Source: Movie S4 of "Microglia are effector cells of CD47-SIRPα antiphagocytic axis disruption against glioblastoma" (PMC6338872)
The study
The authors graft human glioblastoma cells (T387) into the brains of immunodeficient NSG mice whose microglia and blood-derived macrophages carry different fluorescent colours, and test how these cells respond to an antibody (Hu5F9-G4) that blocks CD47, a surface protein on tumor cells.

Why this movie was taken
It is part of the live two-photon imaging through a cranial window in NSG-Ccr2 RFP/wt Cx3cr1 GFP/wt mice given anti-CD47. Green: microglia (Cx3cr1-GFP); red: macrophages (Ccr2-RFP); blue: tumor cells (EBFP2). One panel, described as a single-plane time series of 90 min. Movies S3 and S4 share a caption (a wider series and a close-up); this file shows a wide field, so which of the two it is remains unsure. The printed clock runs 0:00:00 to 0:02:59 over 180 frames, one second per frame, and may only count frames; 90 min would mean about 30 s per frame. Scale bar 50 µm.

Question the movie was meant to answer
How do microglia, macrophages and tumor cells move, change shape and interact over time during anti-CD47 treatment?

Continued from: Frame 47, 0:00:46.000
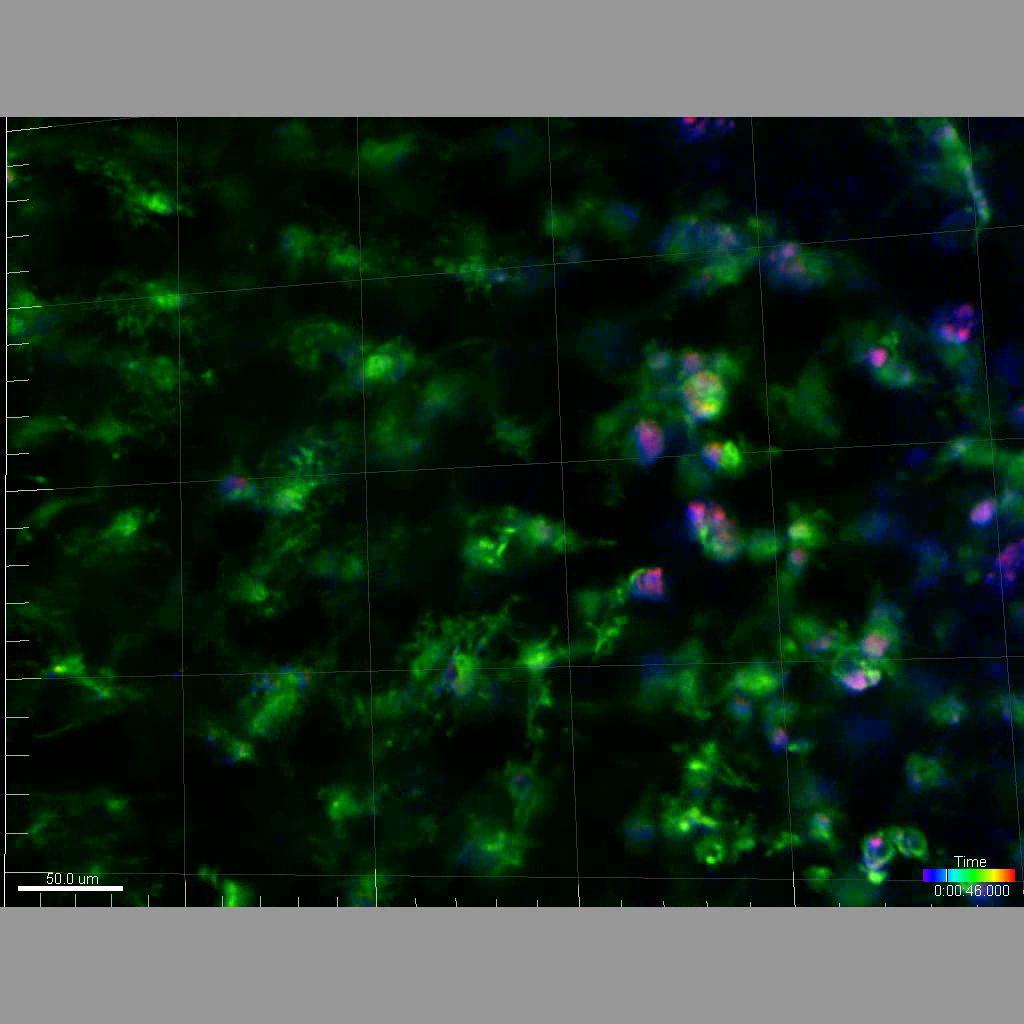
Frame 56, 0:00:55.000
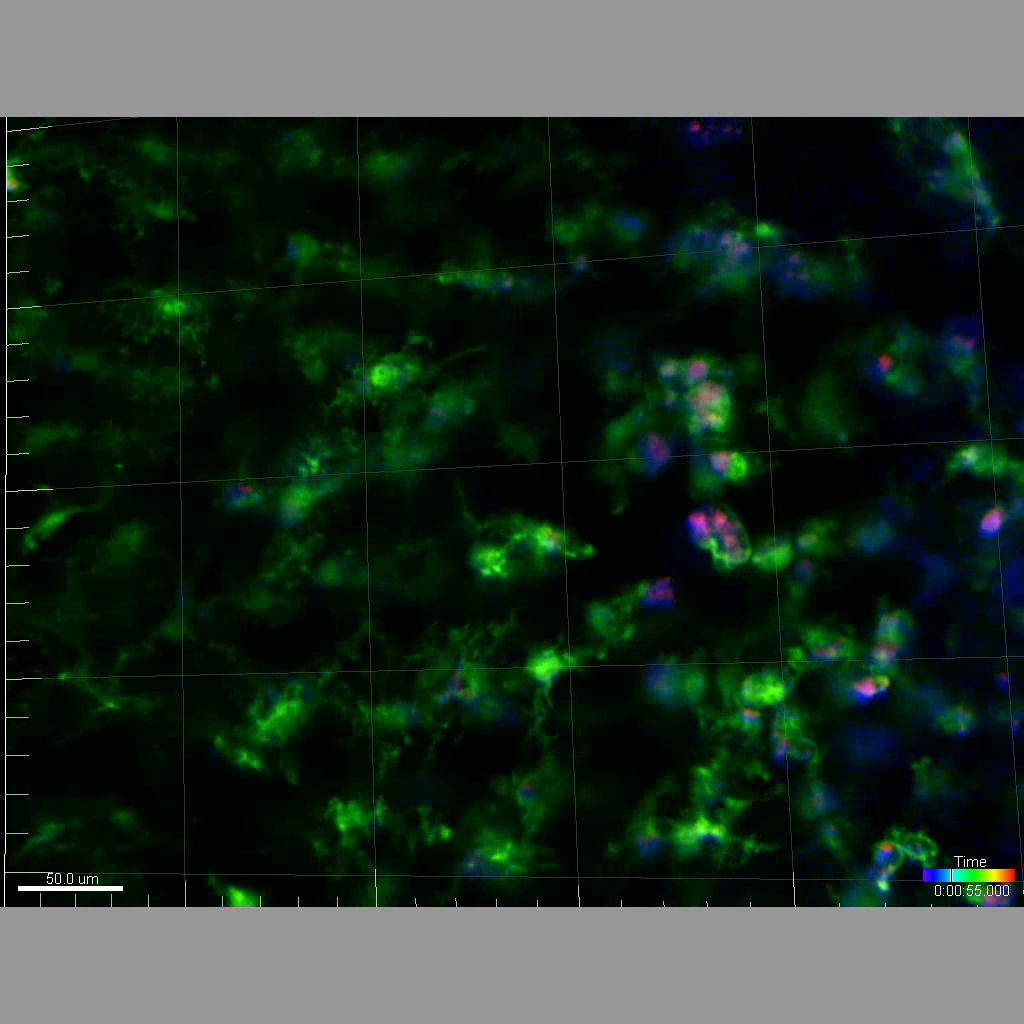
The phagocytes remain anchored, and a slow change of depth over several frames now explains most of what differs. The cells are carried together by about 5-7 µm while arbors and somata enter and leave the section across the field.

The process touching the grainy RFP/EBFP2 cell can now be assigned. A rounded GFP body comes up behind it and tapers directly onto the grainy cell, while the branched arbor below fades, so the contact most likely belongs to this rounded phagocyte. GFP stays along the near edge of the grainy cell, which then dims as a whole; since its surroundings are changing depth, that is not evidence of digestion.

Nearby, the large grain-filled cell now shows a GFP rim along its lower and outer edge, cupping RFP/EBFP2 grains. This fits a loaded phagocyte, or a microglial cell wrapped around one. Closer to the tumor, scattered GFP patches resolve into several separate bodies: a bright oval one, two smaller ones beneath it carrying RFP/EBFP2 grains, and another joined to it by a slanting thin process. The group looks like phagocytes packed side by side. No uptake or closing cup is seen.

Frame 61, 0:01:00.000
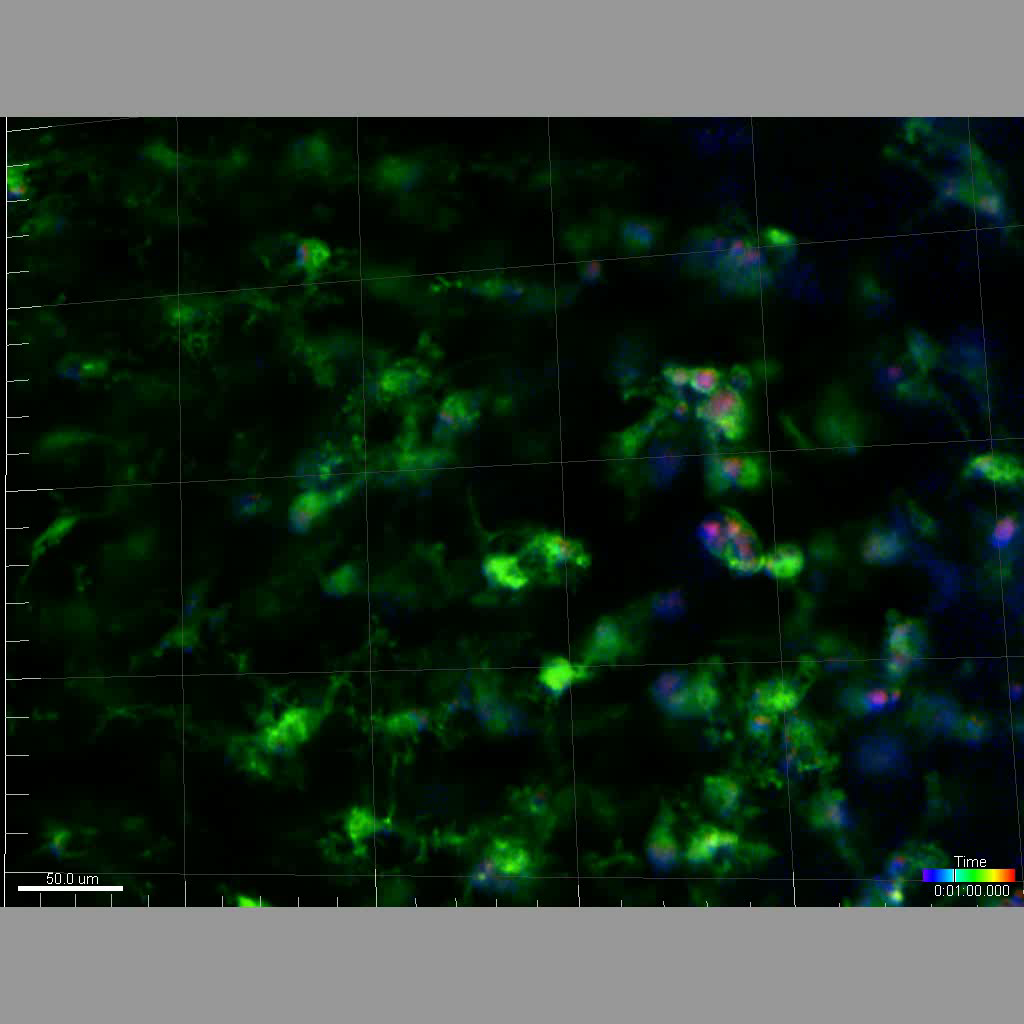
The phagocytes still hold their neighbourhoods, carried together by about 6-7 µm, mostly in the last frames, while a gradual depth change cuts them along new planes. Contact between the large grain-filled cell and the rounded GFP body becomes clearer: a thin GFP shell now outlines more of the oval cell around its RFP/EBFP2 grains, and a narrow, bright GFP neck joins it to the rounded body. This strengthens the reading of the grains as enclosed by GFP cytoplasm, in a loaded phagocyte or a cell wrapped by one. The neck could be a contact between two phagocytes or a bridge within one cell, but its appearance may be sectioning, and no material crosses it.

The bright compact microglia nearby loses its descending arbor as other processes fade too, so retraction is not established. Closer to the tumor, the packed GFP bodies keep their arrangement, and the grains beneath the bright oval one stay where they were. No new uptake is seen.

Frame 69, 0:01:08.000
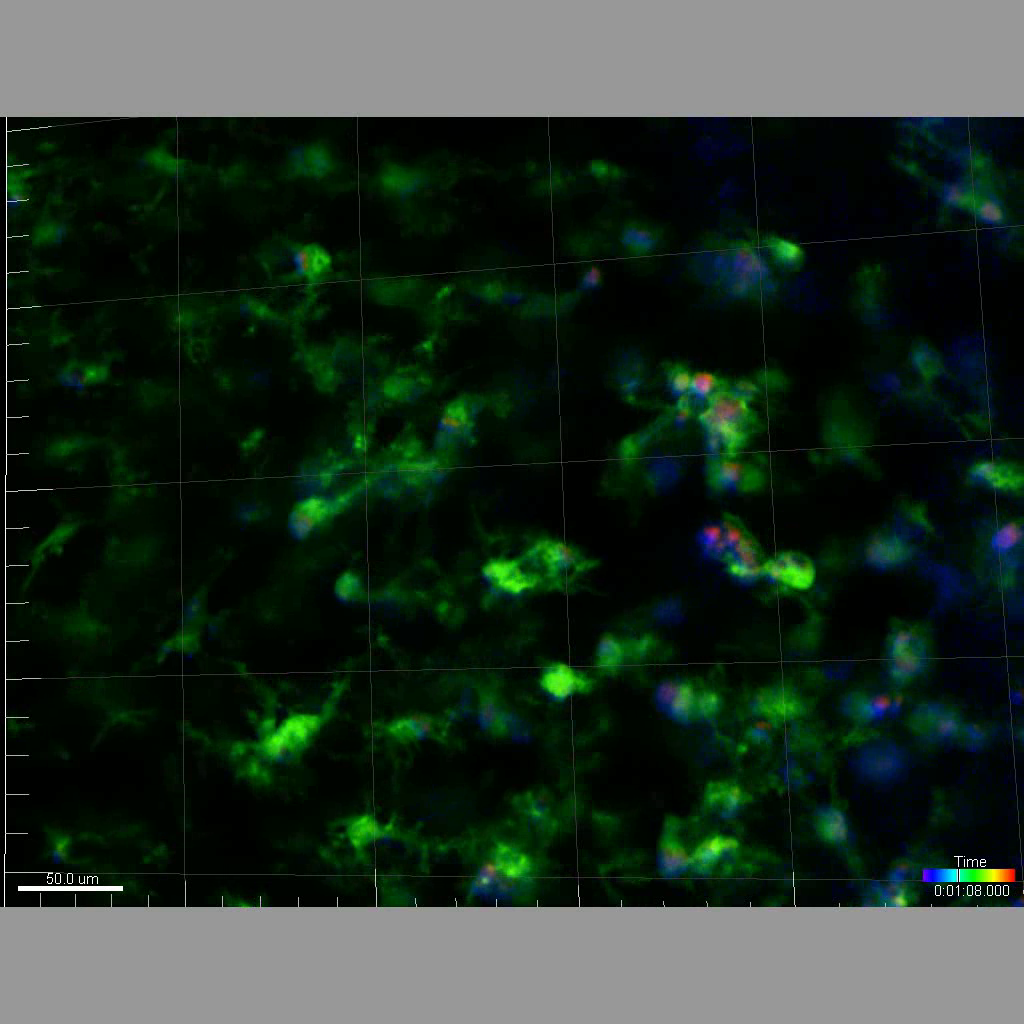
The phagocytes remain settled, carried together by only about 3-4 µm, while the contact between the grain-filled cell and its rounded GFP neighbour holds as the section changes. The GFP neck persists and becomes broader, so it is less likely to be a chance of sectioning, though it still could be either a junction between two cells or a bridge within one. The rounded body grows from about 15 to 20 µm across and brightens in steps, showing small dark spaces that may be vacuoles. It could be swelling or spreading, but entry of its wider middle into the plane is simpler, because the GFP shell over the grain-filled cell thins at the same time. RFP/EBFP2 grains stay on their own side, so no transfer is seen.

Nearer the tumor, the bright GFP bodies give way to a mesh of fine processes, while the elongated microglia-like cell gains a feathery fringe. These opposite changes argue for depth rather than coordinated retraction or activation. No engulfment is visible.

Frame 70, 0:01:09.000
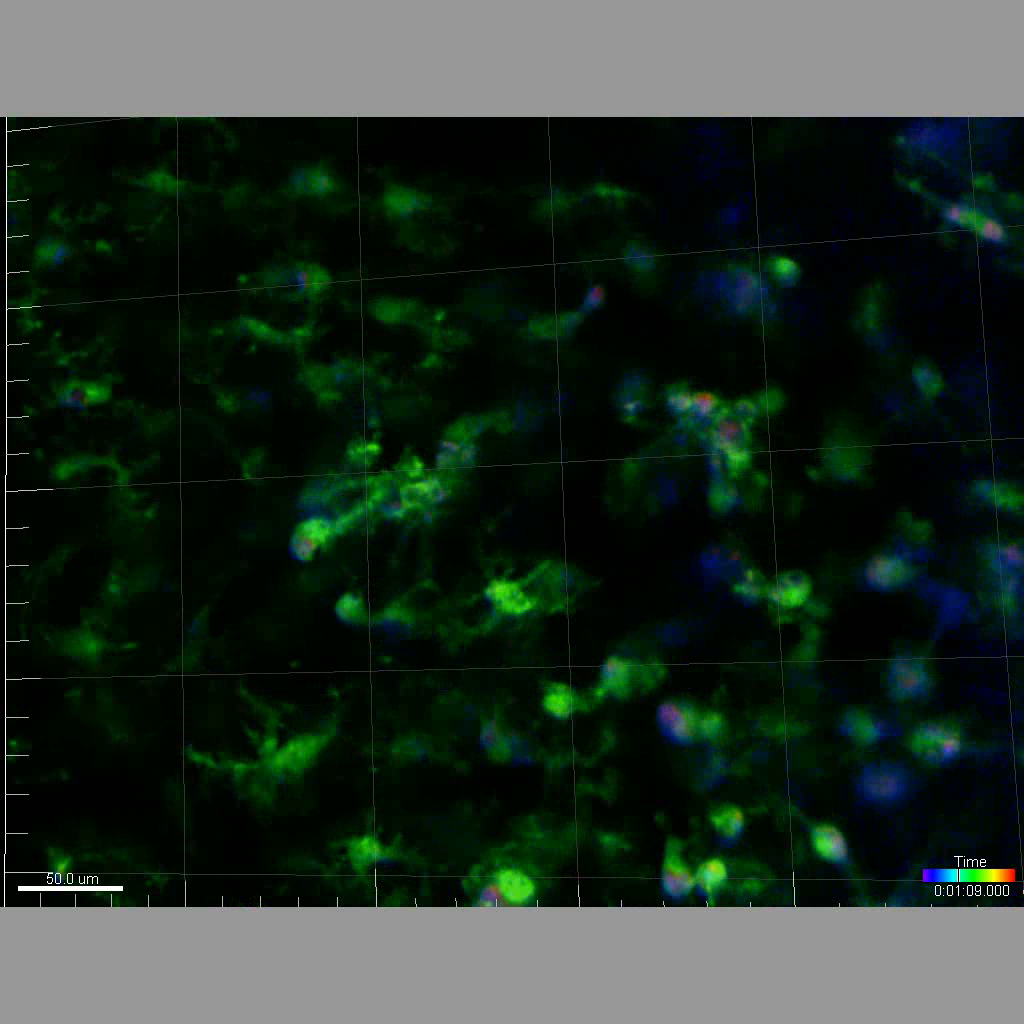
The phagocytes are carried together by about 9-10 µm in one frame, with their spacing kept, so the brain has moved again and a new depth is sampled; migration would not displace every cell equally.

The grain-filled cell loses most of its RFP signal and leaves a dim EBFP2 haze, while its rounded GFP neighbour stays. About 30 s at most is too short for digestion, so the plane has probably passed beyond its grain-rich part. The GFP neck is now patchy and faint, so its earlier broadening was weaker evidence for a lasting bridge than I suggested.

Nearer the tumor, the mesh of fine processes gives way to compact, rounded GFP bodies, several with RFP/EBFP2 material at one side. These look like rounded, possibly loaded phagocytes lying at this depth, not cells that rounded up. The bright compact cell now shows a thin GFP strand toward its neighbour, suggesting contact, while a ramified microglia on the low-tumor side displays long branches. No uptake is seen.

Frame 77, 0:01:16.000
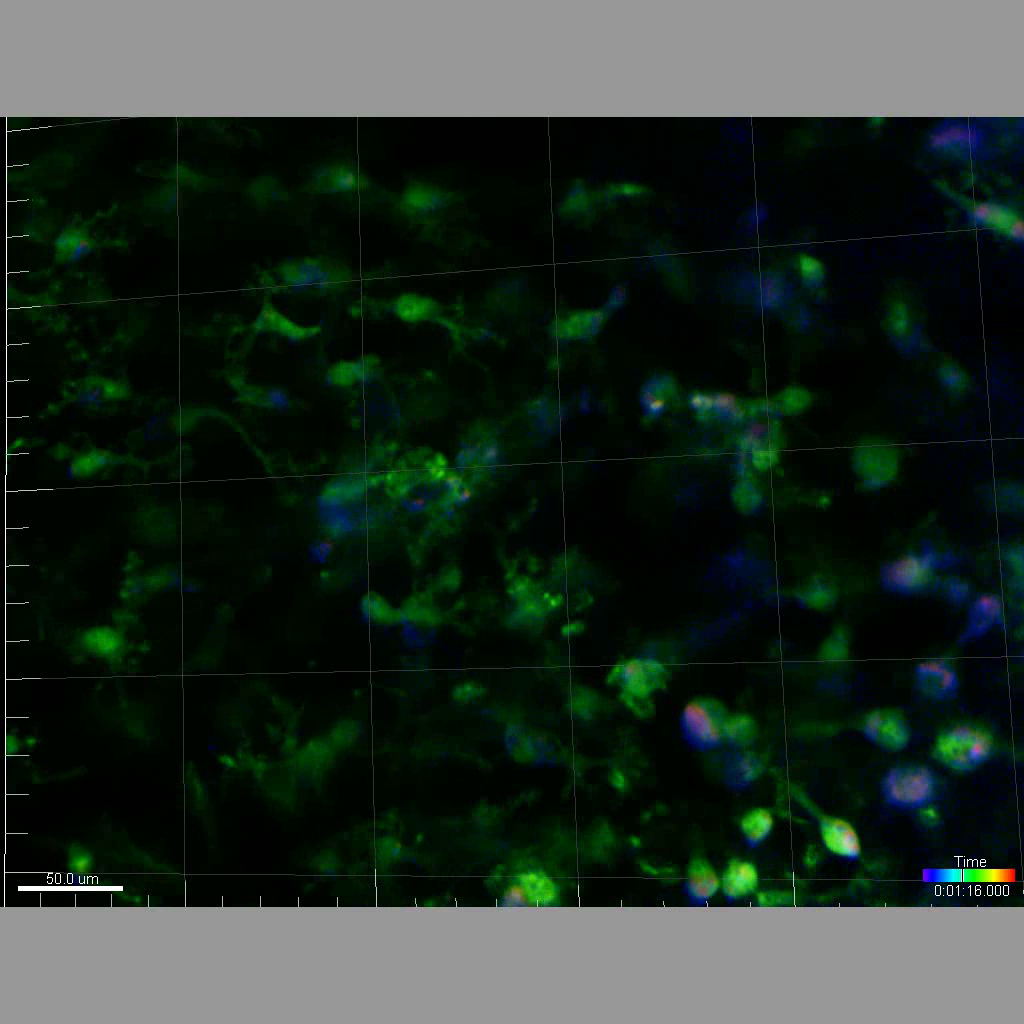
One elongated GFP-bright phagocyte near the tumor now appears to move independently, a possible exception to the anchored behaviour I have described. The tissue drifts gradually by about 10-14 µm, but this cell travels only about half as far as its immediate neighbours. Relative to them it therefore advances roughly 8 µm along the line of its thin process, keeping its spindle-shaped body. If frames are about 30 s apart, that is near 2 µm/min, plausible for a crawling macrophage or activated microglial cell pulling its body along an anchored leading process. An obliquely lying cell cut at successive depths could mimic this, so crawling is only probable.

Depth is clearly changing: the bright compact microglia gives way to punctate processes, and its rounded neighbour nearer the tumor fades as the next GFP body shows a lobed, ruffled margin. The RFP/EBFP2 grains are sharper around a dark centre in one tumor-side cell, possibly vesicles around a nucleus or vacuole. No engulfment is seen.

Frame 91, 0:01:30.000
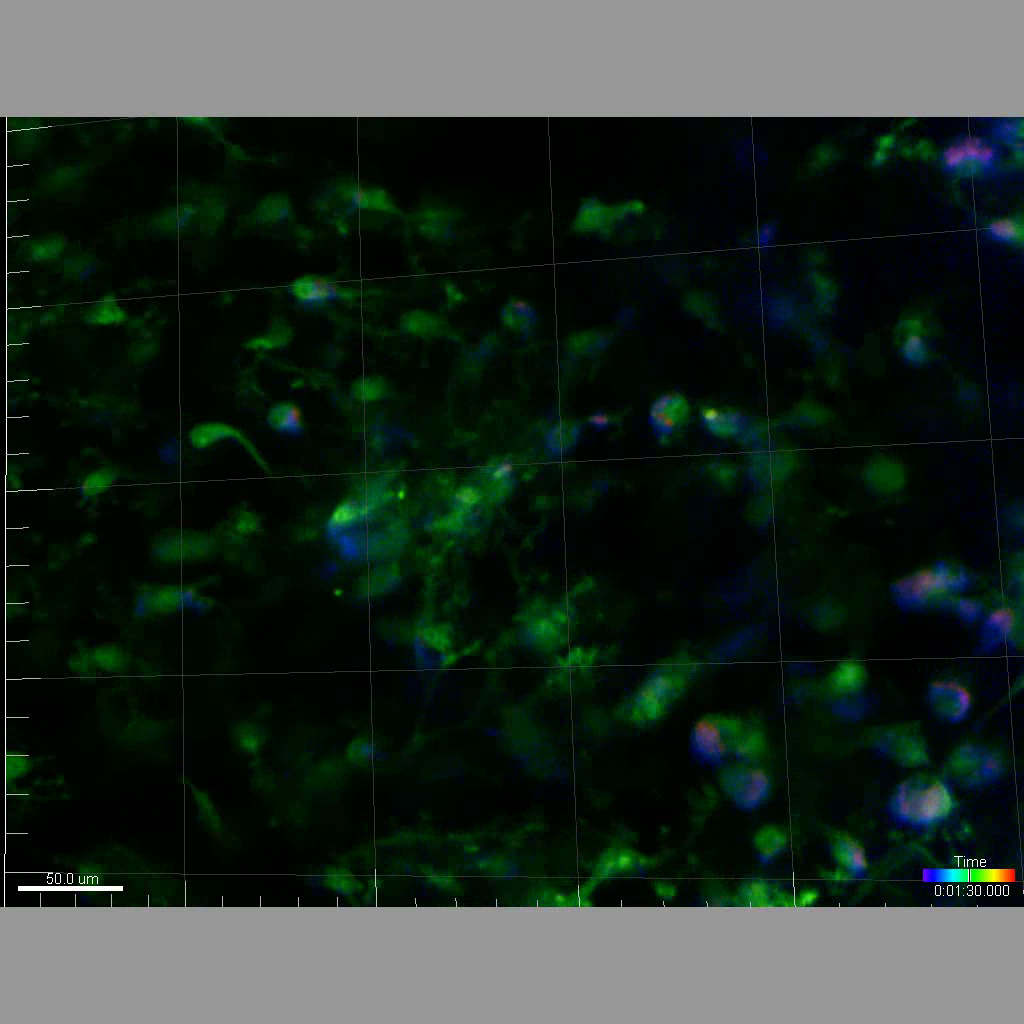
The spindle-shaped GFP phagocyte near the tumor gains only another 2-3 µm on its neighbours and then keeps pace: it and the adjacent rounded GFP cell are both carried about 9-10 µm. Its thin process and much of its body fade together. The ground it gained is not lost although the section keeps changing, so a brief crawl remains about as likely as an obliquely lying cell cut at successive depths.

A lobed GFP phagocyte nearby instead loses its ruffled outline, shows a bright projection partway through, and ends as a tapered body pointing toward diffuse EBFP2 signal. Its projections come and go while the grainy round cell beside it keeps its shape, which fits polarization by actin-driven protrusion, but the same slow depth change could reveal an elongated part.

That depth change brings other cells into view. On the low-tumor side, the faint curved strand gains a rounded GFP body, so it belongs to a long-tailed cell, perhaps following a capillary. Near the large cluster, a round GFP cell comes to show RFP grains along its edge, consistent with internal cargo. The RFP arc around the dark-centred tumor-side cell persists, favouring a stable compartment. No engulfment is seen.

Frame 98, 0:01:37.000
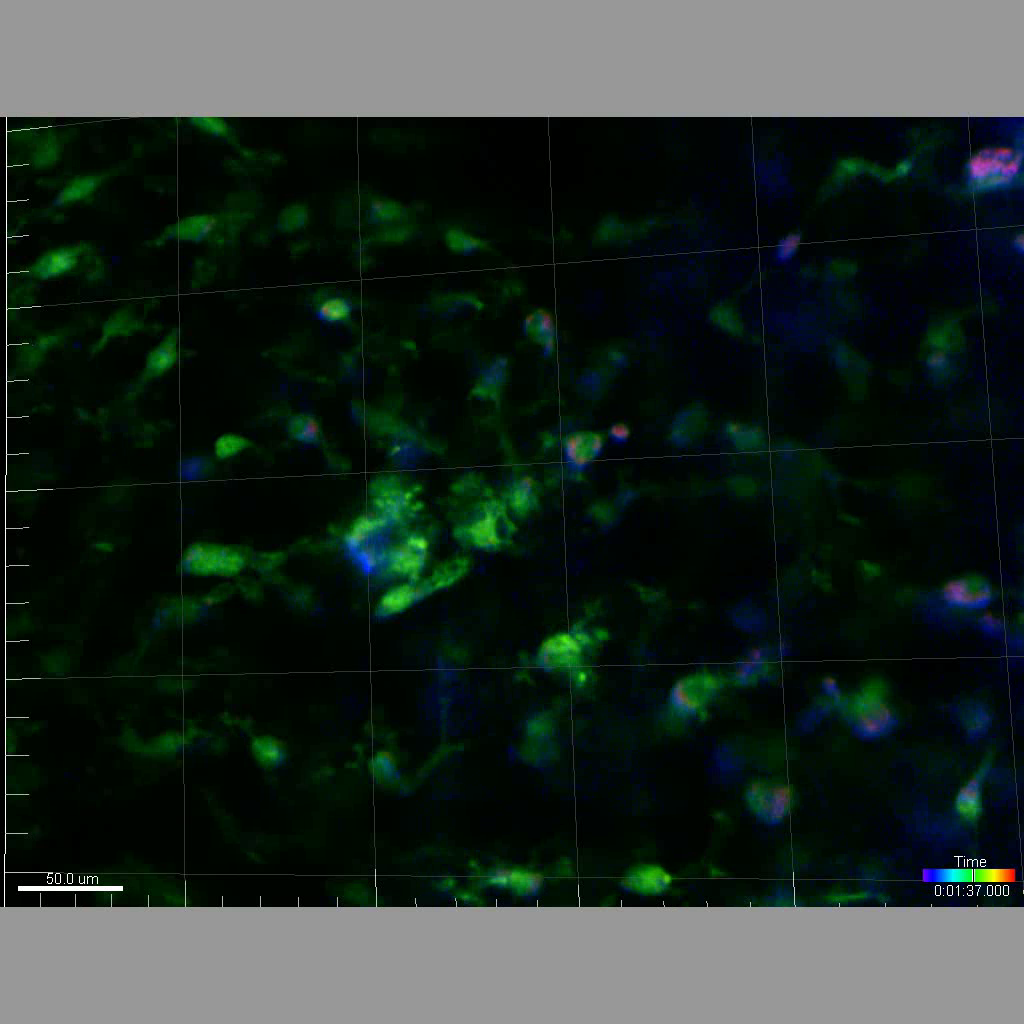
A second group of phagocytes comes into clearer view, about 190 µm from the opening cluster on the low-tumor side, as GFP-rich cells packed against an EBFP2 patch. The tissue drifts gradually by about 10-13 µm and its depth changes, so this need not be recruitment. Lobed GFP now curves around much of the EBFP2, the adjoining body shows dark, vacuole-like spaces, and a GFP body below lengthens step by step into a spindle about 40-45 µm long. That could be spreading along the cluster, but an elongated cell entering the plane is simpler. No EBFP2 is seen entering a cell.

The tapered phagocyte nearer the tumor gains roughly 10 µm on its neighbours, toward the EBFP2 it pointed at, and ends rounder, with RFP along one edge. Crawling fits the earlier polarization, yet its trailing part fades, so a slanted cell cut at successive depths fits equally well. Grainy neighbours and the long-tailed cell's tail also fade, too many together for clearance or retraction.

